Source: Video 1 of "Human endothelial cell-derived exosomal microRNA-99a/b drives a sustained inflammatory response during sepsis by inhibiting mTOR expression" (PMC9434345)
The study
The authors infect cultured human aortic endothelial cells with Staphylococcus aureus, isolate the exosomes (small vesicles) these cells release, add them to human THP-1 monocytes, and test what the exosomes do to the monocytes.

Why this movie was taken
It follows monocytes live after exosomes are added. Endothelial cells were stained with a near-infrared dye (NIR-AZA, which labels plasma membrane and cytosol non-specifically) and infected for 24 h; their exosomes were then isolated and given to unstained monocytes in ibidi chambers. Left panel: dye fluorescence alone (Cy5 channel, shown magenta). Right panel: the same field, transmitted light (DIC) with the fluorescence overlaid. The printed clock runs from 00:00 to 19:30 hrs; the paper states one image every 5 min over 16 h, so the exact interval is unsure. The file has no descriptive caption; no label in the frames names the treatment. Scale bar 30 µm.

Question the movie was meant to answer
Where is the dye signal relative to the monocytes, and does its position or brightness change over time?

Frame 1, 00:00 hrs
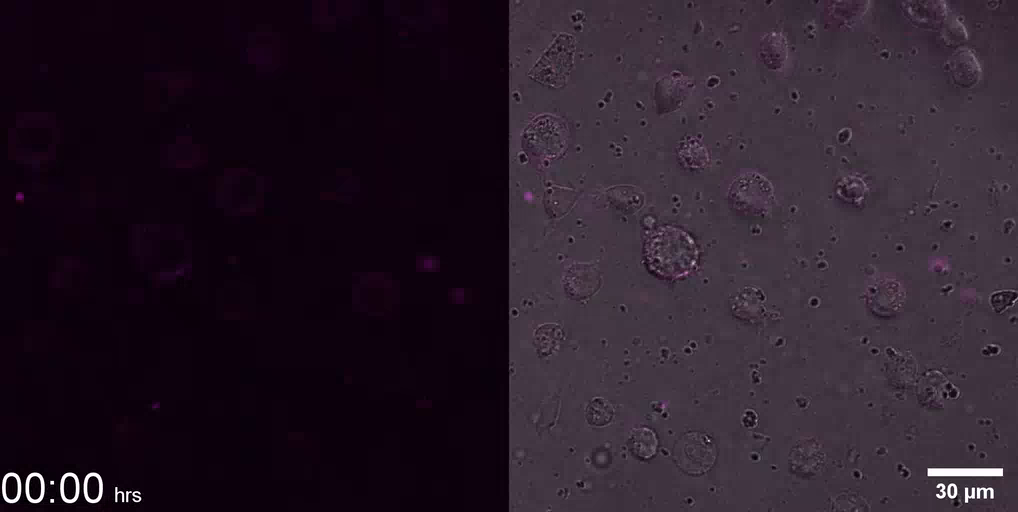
Human THP-1 monocytes are being given exosomes from infected aortic endothelial cells. Exosomes are membrane vesicles of roughly 30–150 nm that carry proteins and RNA between cells. In other systems, recipient cells bind them at the surface, then mostly take them up by endocytosis or macropinocytosis into endosomes and lysosomes, though some may fuse with the plasma membrane. The monocytes were unstained, so NIR-AZA on them should come from the exosome preparation. Single exosomes are too small to resolve, and the dye could also arrive as free dye or dye exchanged between membranes, so signal alone does not prove whole-vesicle uptake.

At clock zero the monocytes carry little dye, and what they have lies mainly at their edges: several show faint rings around dim centres, and the large granular cell has a stronger patch on its rim. This suggests early surface association, although autofluorescence could contribute. A few brighter spots lie away from cells, probably vesicle or dye aggregates. Most monocytes are round and granular, as expected for this suspension line, but a few extend thin processes, so some are already attached. The micrometre-sized particles between cells are mostly unlabelled and far too large to be single exosomes; their identity is unclear.

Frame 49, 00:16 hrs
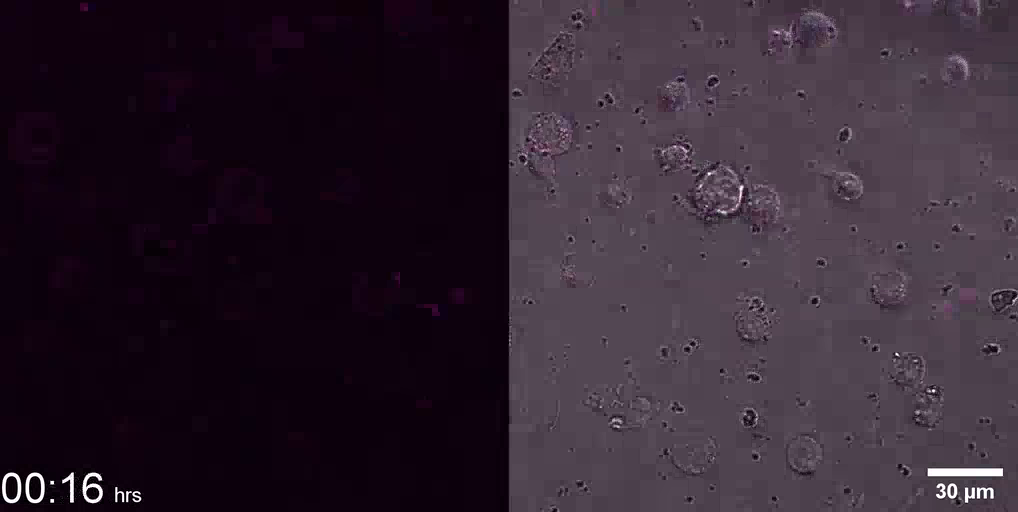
Some monocytes are actively moving and changing shape, but dye delivery has not detectably increased. The large granular cell creeps about 9 µm by 00:10, then deforms and travels roughly 25 µm in six minutes by the printed clock, ending against a neighbour. Nearby particles hold their positions, so this is crawling rather than flow or drift, probably amoeboid movement driven by actin and myosin. Another small monocyte, to its right, now has a thin tail, which suggests polarisation. Neither change can be attributed to exosomes without a control.

The large cell's dye patch shifts along its rim before the fast move, then fades from view. Surface material carried by membrane flow, detachment or movement out of focus could all explain this. A bright spot also approaches a second monocyte, touches its edge around 00:08–00:10, and lies apart again by 00:14, so contact alone does not show uptake. Compression leaves stale faint rings in the fluorescence panel, making weak dye changes unreliable.

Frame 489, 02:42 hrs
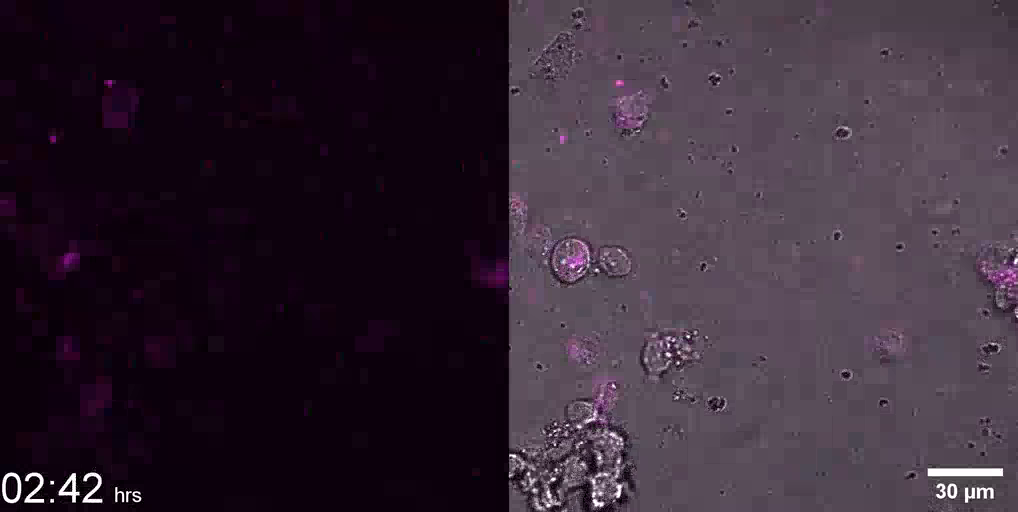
The monocytes are crawling throughout, gathering into clusters, and taking on much more dye: the summed NIR-AZA signal across the field rises roughly four- to five-fold from 00:16 to 02:42. The large granular cell keeps moving from the start of this interval, and tailed, elongated shapes are common from about 00:40. Cells arrive at the lower left from about 00:52 and form a multicellular mass roughly 50 µm across by 02:42, while another labelled group sits at the right edge. The granular patch at the upper left and the small particles stay put, so this is cell migration, not field drift. Activated leukocytes are known to adhere through LFA-1 and ICAM-1, which could operate here, but THP-1 cells also clump in ordinary culture.

Dye is now concentrated in patches on particular cells. One large rounded monocyte can be followed from 01:44: it carries a dye cap at 01:52 while two small cells press against it, loses and regains small partners, and at 02:42 has a bright patch within its outline. This shift from rim to interior fits endosomal accumulation, but dye on the upper or lower surface would look similar. Much of the large cluster remains weakly labelled, so crowding alone does not produce the signal.

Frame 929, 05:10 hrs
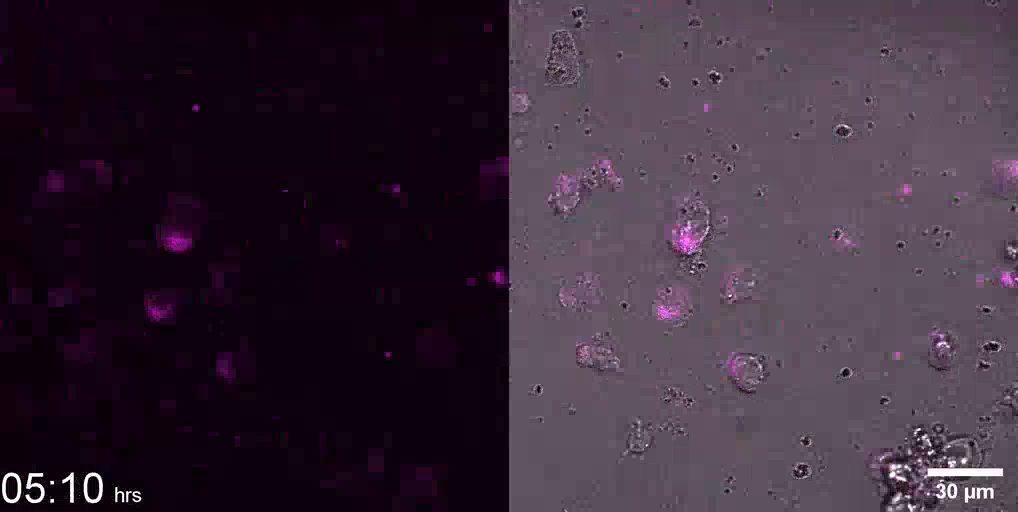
Two monocytes now concentrate NIR-AZA in a persistent patch at one side, and both gain dye rather than only rearranging it. The rounded cell with an internal patch at 02:42 can be followed: its signal lies toward its lower side from 03:56 and stays polarised as the cell loses its round shape at 04:44–05:10. Its summed dye rises about 1.4-fold. A flatter neighbour below gains about 1.5-fold, with its patch also toward the lower side. Continued delivery plus gathering in late endosomes and lysosomes near the centrosome, which in other cells depends on dynein, fits both changes; surface binding with capping at the cell's rear would look similar. More cells in the field now carry visible dye, and another monocyte shows a hollow rim at 03:56, so surface labelling persists on some cells.

A cluster passes the flatter cell at 04:20, partly leaves the field, then appears to have travelled roughly 140 µm by 05:10. Loose rolling or collective crawling could explain this; the flatter cell stays behind and the cluster remains mostly weakly labelled. The upper-left granular patch, earlier treated as a fixed marker, has changed shape after a round cell overlapped it at 04:44, so the stationary small particles are the better reference.

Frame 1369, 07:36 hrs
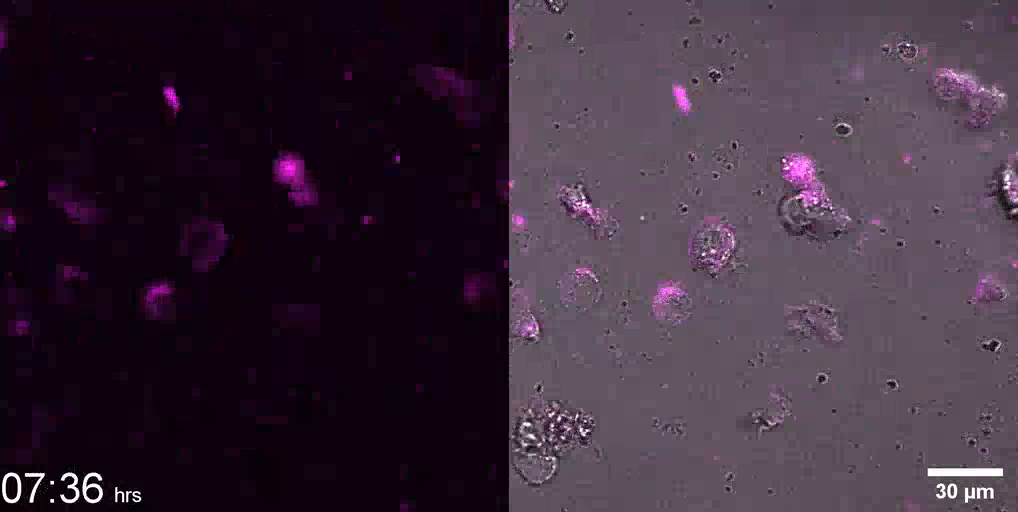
The flatter monocyte is repositioning its NIR-AZA store while staying in place and slowly gaining dye, by about a quarter from 05:10 to 07:36. Its patch lies at the lower side at 05:10, passes round its right side by 05:34 and its top by 06:08, and forms an upper-left crescent from about 06:42. Endosomes or lysosomes moving around the nucleus would explain this. A surface cap could also rotate, but a cap fixed at a crawling cell's rear now seems less likely. Its rounder neighbour keeps a patch until about 06:40, then dims; at 07:36 the same cell shows a diffuse ring. Its summed dye falls by only about a quarter, so most of the lost patch is dispersal within the cell, with focus a possible contributor.

The brightest bodies, a 12 µm rounded one attached to a ruffled monocyte and a rod with no clear cell outline, appear only after 07:12. They probably arrived already labelled, as stained debris, aggregates or dying cells.

From 05:58 to 07:36 a weakly labelled cluster, rounded cells around a granular core, travels about 100 µm. Monocytes also remove the upper-left granular patch: from 05:16 they seize it, fold it into a dark curved band by 05:28, and carry it out of the field by 05:44, so it was a pliable sheet of loose material rather than a fixed feature.

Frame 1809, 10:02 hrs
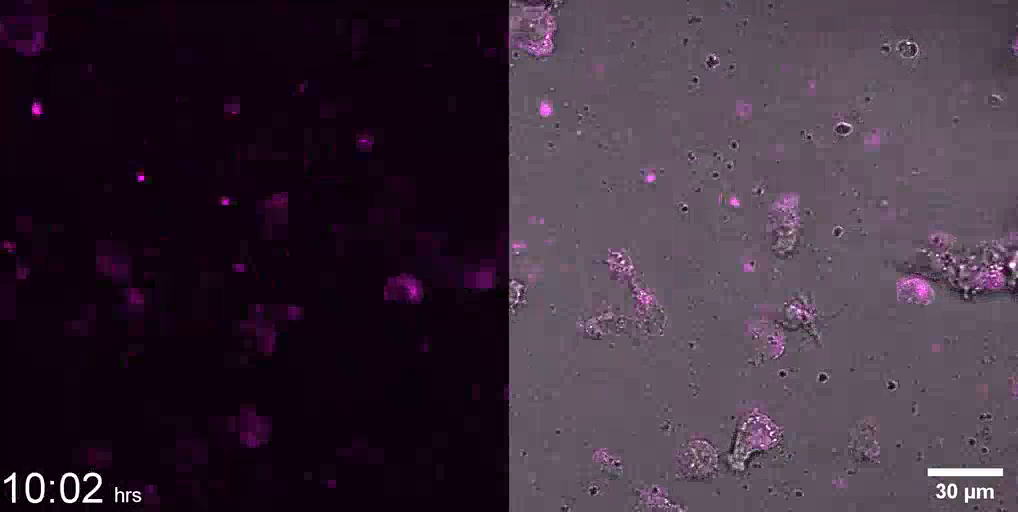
The long-stationary flatter monocyte finally moves, after meeting its rounder labelled neighbour. The two touch at about 07:40, stay in contact while the flatter cell passes beneath and round the other, and part by about 08:06. Both then carry more summed NIR-AZA than before, the flatter cell by about half and the rounder one, with a dense patch again, by more. Gain in both argues against a simple hand-over from one to the other; added uptake or a change in height or focus could explain it, and the rounder cell's earlier dimming was clearly not permanent loss. The flatter cell can be followed as the rounded, crescent-bearing monocyte at 08:24. It travels about 45 µm between 08:50 and 09:14 and lies beside a cluster by 10:02. Dye in endolysosomes or cytoplasm, excluded from a large off-centre nucleus, would give the crescent; a surface cap remains possible without a nuclear or membrane marker. The field as a whole does not grow steadily brighter here.

The bright round body stays attached to its ruffled monocyte until both leave by about 07:58, so it was not loose. The rod tumbles nearby until about 08:02, and a broader one drifts through from 09:28 to 09:48, which fits free labelled debris. The cluster arriving at right carries patchy dye, unlike earlier, weakly labelled ones.

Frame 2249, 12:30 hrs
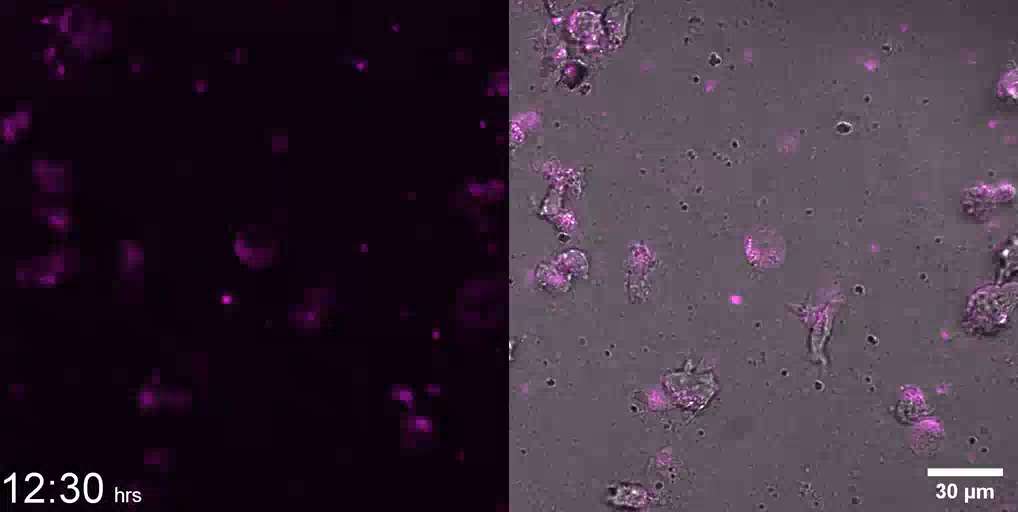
The rounded monocytes are rearranging their NIR-AZA without clearly gaining more. One that settles in mid-field by 11:16 stays there until 12:30, yet its dye crescent shifts from the top, to a U around the lower side at 11:40, to the left side by 12:04. The dim zone it curves around is large and off-centre, as a nucleus would be, so nuclear and organelle turning is a good guess, though a mobile surface cap is not excluded. The crescent-bearing monocyte noted beside the cluster probably moves about 35 µm by 10:28, then stays nearly still until 11:40 as its upper cap becomes a more central patch.

A spiky, adherent monocyte spreads and then elongates with a forked end, carrying only modest dye. The large cluster seen from 10:52 to 12:04 mixes strongly labelled and almost unlabelled cells in direct contact. Uptake or retention therefore probably differs between cells, and contact has not evened out the label. By 12:30 most visible monocytes carry some dye, but turnover of cells in the field prevents reading this as rising uptake.

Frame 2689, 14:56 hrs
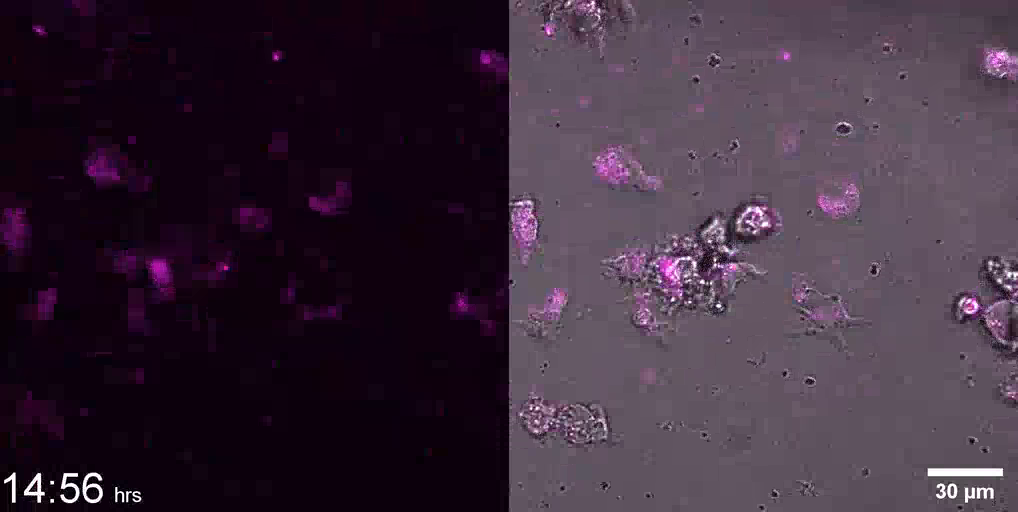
Most monocytes keep patchy NIR-AZA while switching between crawling and holding position. After a dip around 13:00, the labelled signal across the field climbs again, mainly because labelled cells enter. The mid-field rounded cell travels about 30 µm by 13:18, then barely moves, and its own summed dye rises only modestly. Its crescent nevertheless shifts from the left, through the upper and right sides, to a U around the lower right by 14:56. Continued shifts in a stationary cell fit dye-bearing organelles or cytoplasm turning around a nucleus, but don't exclude a mobile cap. A labelled spot beside it at 13:18 is gone by 13:42.

A group with one strongly labelled patch crawls about 125 µm from 12:24 to 13:12, brushing the mid-field cell and overlying the spiky monocyte at about 12:56–13:04. It leaves with its bright patch intact, and the spiky cell stays weakly labelled while extending and retracting thin processes, probably by cycles of actin-driven protrusion and contraction. Brief contact therefore does not visibly share dye.

A multicellular mass enters from the left at about 13:44, takes in a labelled group that was carrying a dark angular flake, and moves on across the field, so clusters grow by collision. By 14:56 a labelled, tailed monocyte lies free beside it, probably left behind, so adhesion looks reversible. One dense patch stands out within the mass, although cell layering and focus make brightness there hard to compare.

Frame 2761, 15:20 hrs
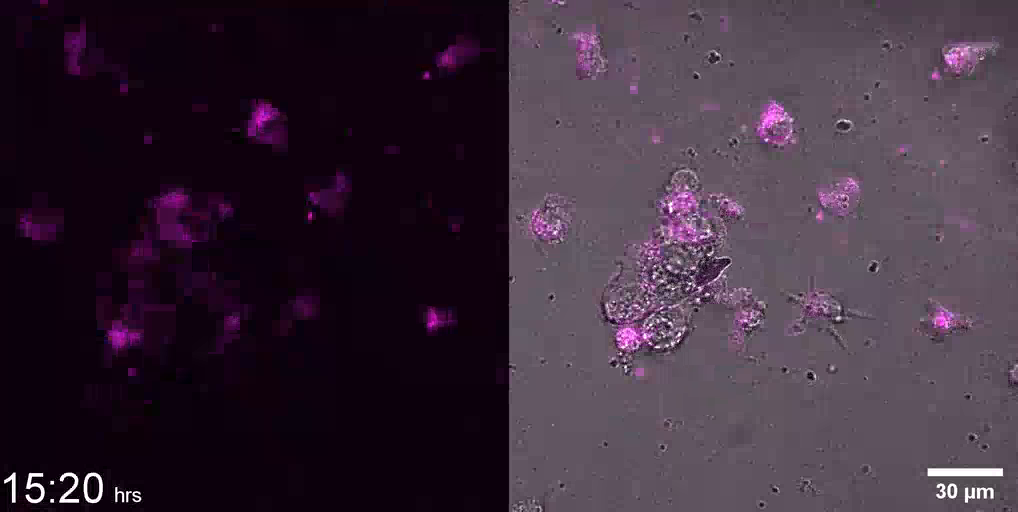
Monocyte clusters are growing by merging. Two small groups, each a strongly labelled monocyte against a larger, weakly labelled partner, travel separately below the mass, meet by 15:16 and appear to join it by 15:20, making an aggregate about 80 µm long. The strong contrast persists within these groups, so direct contact still hasn't visibly evened out the NIR-AZA. Meanwhile, a tailed cell leaves the mass around 15:00–15:04, so adhesion remains reversible.

The mass's dense patch gives way to a broad labelled band by 15:16, then dimmer, scattered signal. Labelled cells joining or sliding into focus explain this better than rapid uptake.

The labelled monocyte above crawls about 65 µm, with its patch mainly on the trailing side from 15:04 to 15:12. Crawling leukocytes often carry the centrosome and its organelles behind the nucleus, which fits endolysosomal dye, but a rear surface cap fits this cell equally well. The mid-field rounded cell stays put, and the spiky one compacts its body while keeping long processes.

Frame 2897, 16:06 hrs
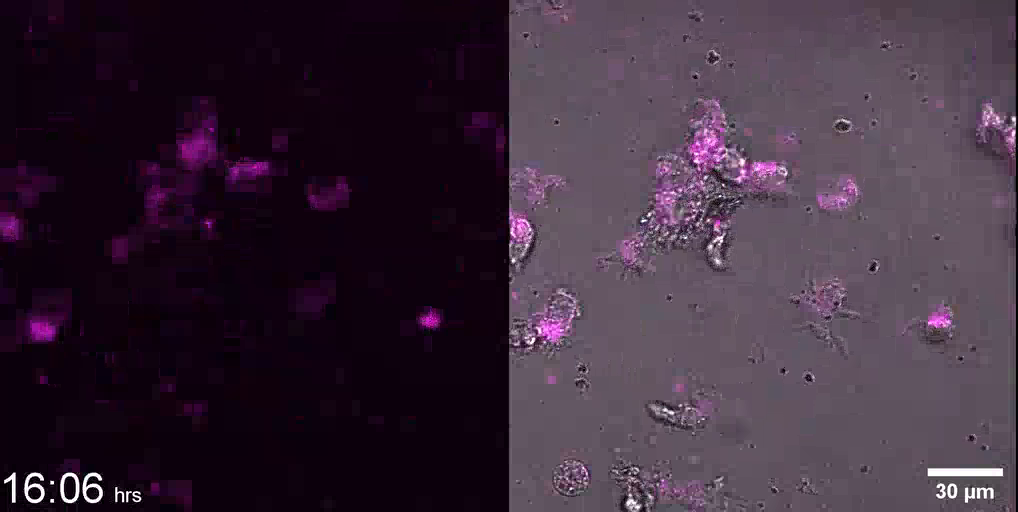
Monocyte contacts are proving transient, so the merger reported at 15:20 was mostly a brief encounter rather than lasting growth of the mass. Both paired groups separate from it by 15:28 and travel about 25–35 µm by 15:36. Meanwhile, the labelled monocyte above crawls down and probably joins the mass by 15:36. The cells then form labelled arms and rearrange upward, consistent with weak, renewable adhesions and continuing actomyosin-driven motility.

One strongly labelled monocyte, followed with its weakly labelled partner from 15:42, flattens into a dimmer band at 15:58 and shows a compact bright patch again at 16:06. This is better explained by changing cell thickness, organelle spread or focus than by loss and renewed uptake of NIR-AZA. Their contrast still persists despite contact.

The stationary mid-field cell now holds its lower U of dye for roughly 40 minutes, so its earlier turning has slowed. The spiky monocyte keeps remodelling its processes in place.

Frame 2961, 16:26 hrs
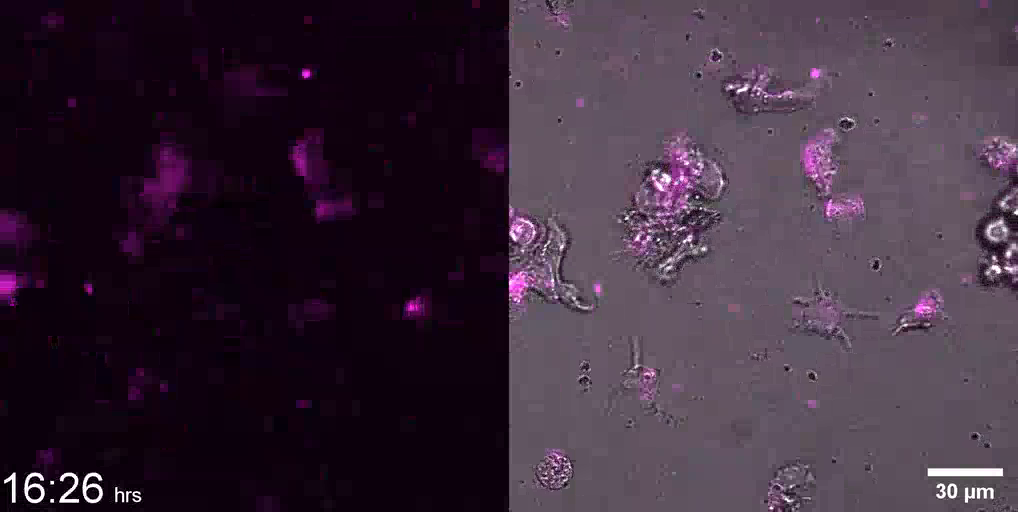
Monocytes keep exchanging partners without visibly exchanging NIR-AZA. A strongly labelled cell on the right arm of the mass pulls free by 16:16, crosses the gap, and meets the stationary mid-field monocyte by 16:24. By 16:26 it stretches out above that cell, and both remain labelled. The mass then compacts, its dye forming a broad central band, while a labelled, spiky cell stays at its lower edge and probably anchors it.

Adherent monocytes are also extending farther. The weakly labelled spiky cell sends a long process toward its bright neighbour, and another below sprouts long, thin processes by 16:26, probably through actin assembly and substrate adhesion. The bright neighbour elongates, rounds and elongates again while retaining its dense patch, so that store survives marked shape changes.

A monocyte entering above shows a bright end at 16:16–16:20, then only weak dye, with a separate bright spot nearby. Shedding, passing debris or focus could explain this; release isn't demonstrated.

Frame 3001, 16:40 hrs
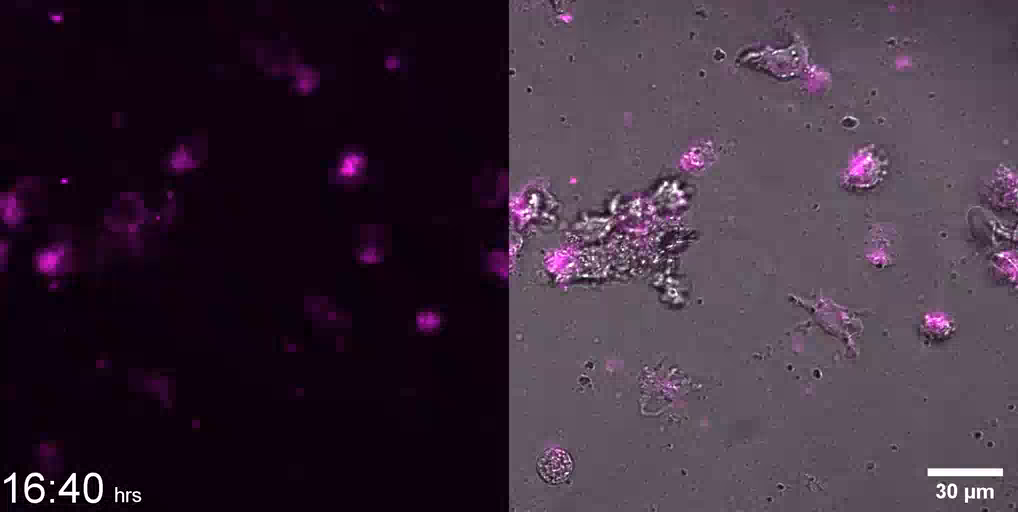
Monocyte contacts keep turning over, again without visible sharing of NIR-AZA. The labelled cell that stretched above the mid-field monocyte lets go at about 16:34; the two move in different directions and lie about 35 µm apart by 16:40. As the upper cell rounds, its long dye band becomes one compact, brighter patch, probably because retraction gathers the labelled organelles and thickens the cell, rather than through new uptake. The mid-field cell keeps a smaller, dimmer patch.

The large mass loses one labelled monocyte, which works free of its upper edge by 16:38, while a strongly labelled cell and its weakly labelled partner arrive from the left and join by 16:40. The mass's dimmer centre therefore probably reflects cell exchange and rearrangement, not dye loss.

The spiky monocyte's long process has shortened, and the one below contracts by 16:32, then spreads again, so these extensions were temporary. At the top, a faint labelled body now abuts the monocyte; whether it is a protrusion, an overlapping cell or debris remains unclear.

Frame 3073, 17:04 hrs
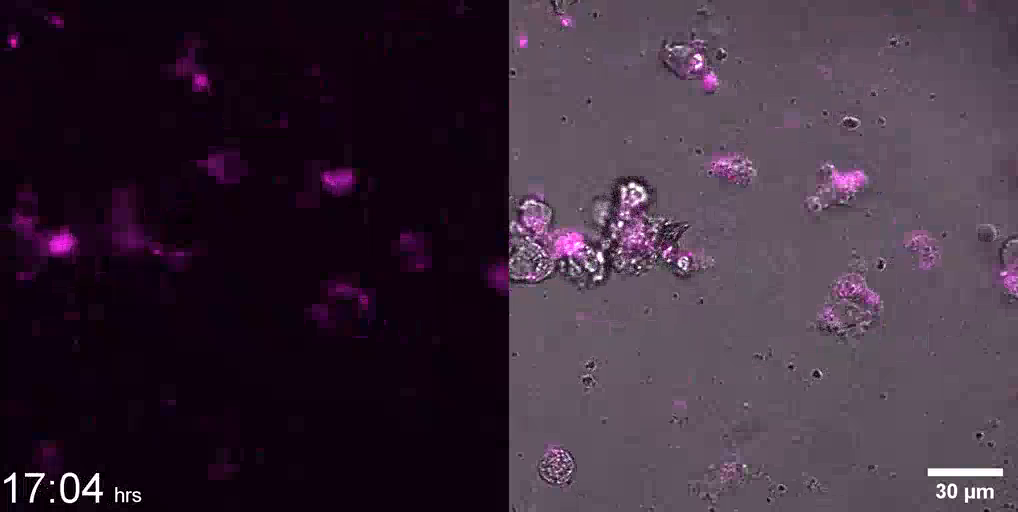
A strongly labelled monocyte has moved onto its spiky neighbour, giving the closest test so far of whether contact shares NIR-AZA. It crawls about 25 µm and touches the spiky cell by 16:56, keeping its patch compact through 17:00. At 17:04 the pair forms one rounded body with dimmer dye arcing over it. Flattening or wrapping of the labelled cell would spread its dye this way. Transfer, engulfment or fusion can't be excluded, because the boundary between the cells is no longer clear.

The top monocyte stretches into a column, reaches the labelled cell at the mass's upper edge around 16:56, then retracts upward by 17:04. A bright body beside it appears to travel along, so attachment now looks likelier than passing debris. That labelled cell had rejoined the mass by 16:48 and is free again, so its earlier release was temporary. Meanwhile, the mid-field monocyte drifts about 18 µm rightward with its dye still curved around a dim zone.

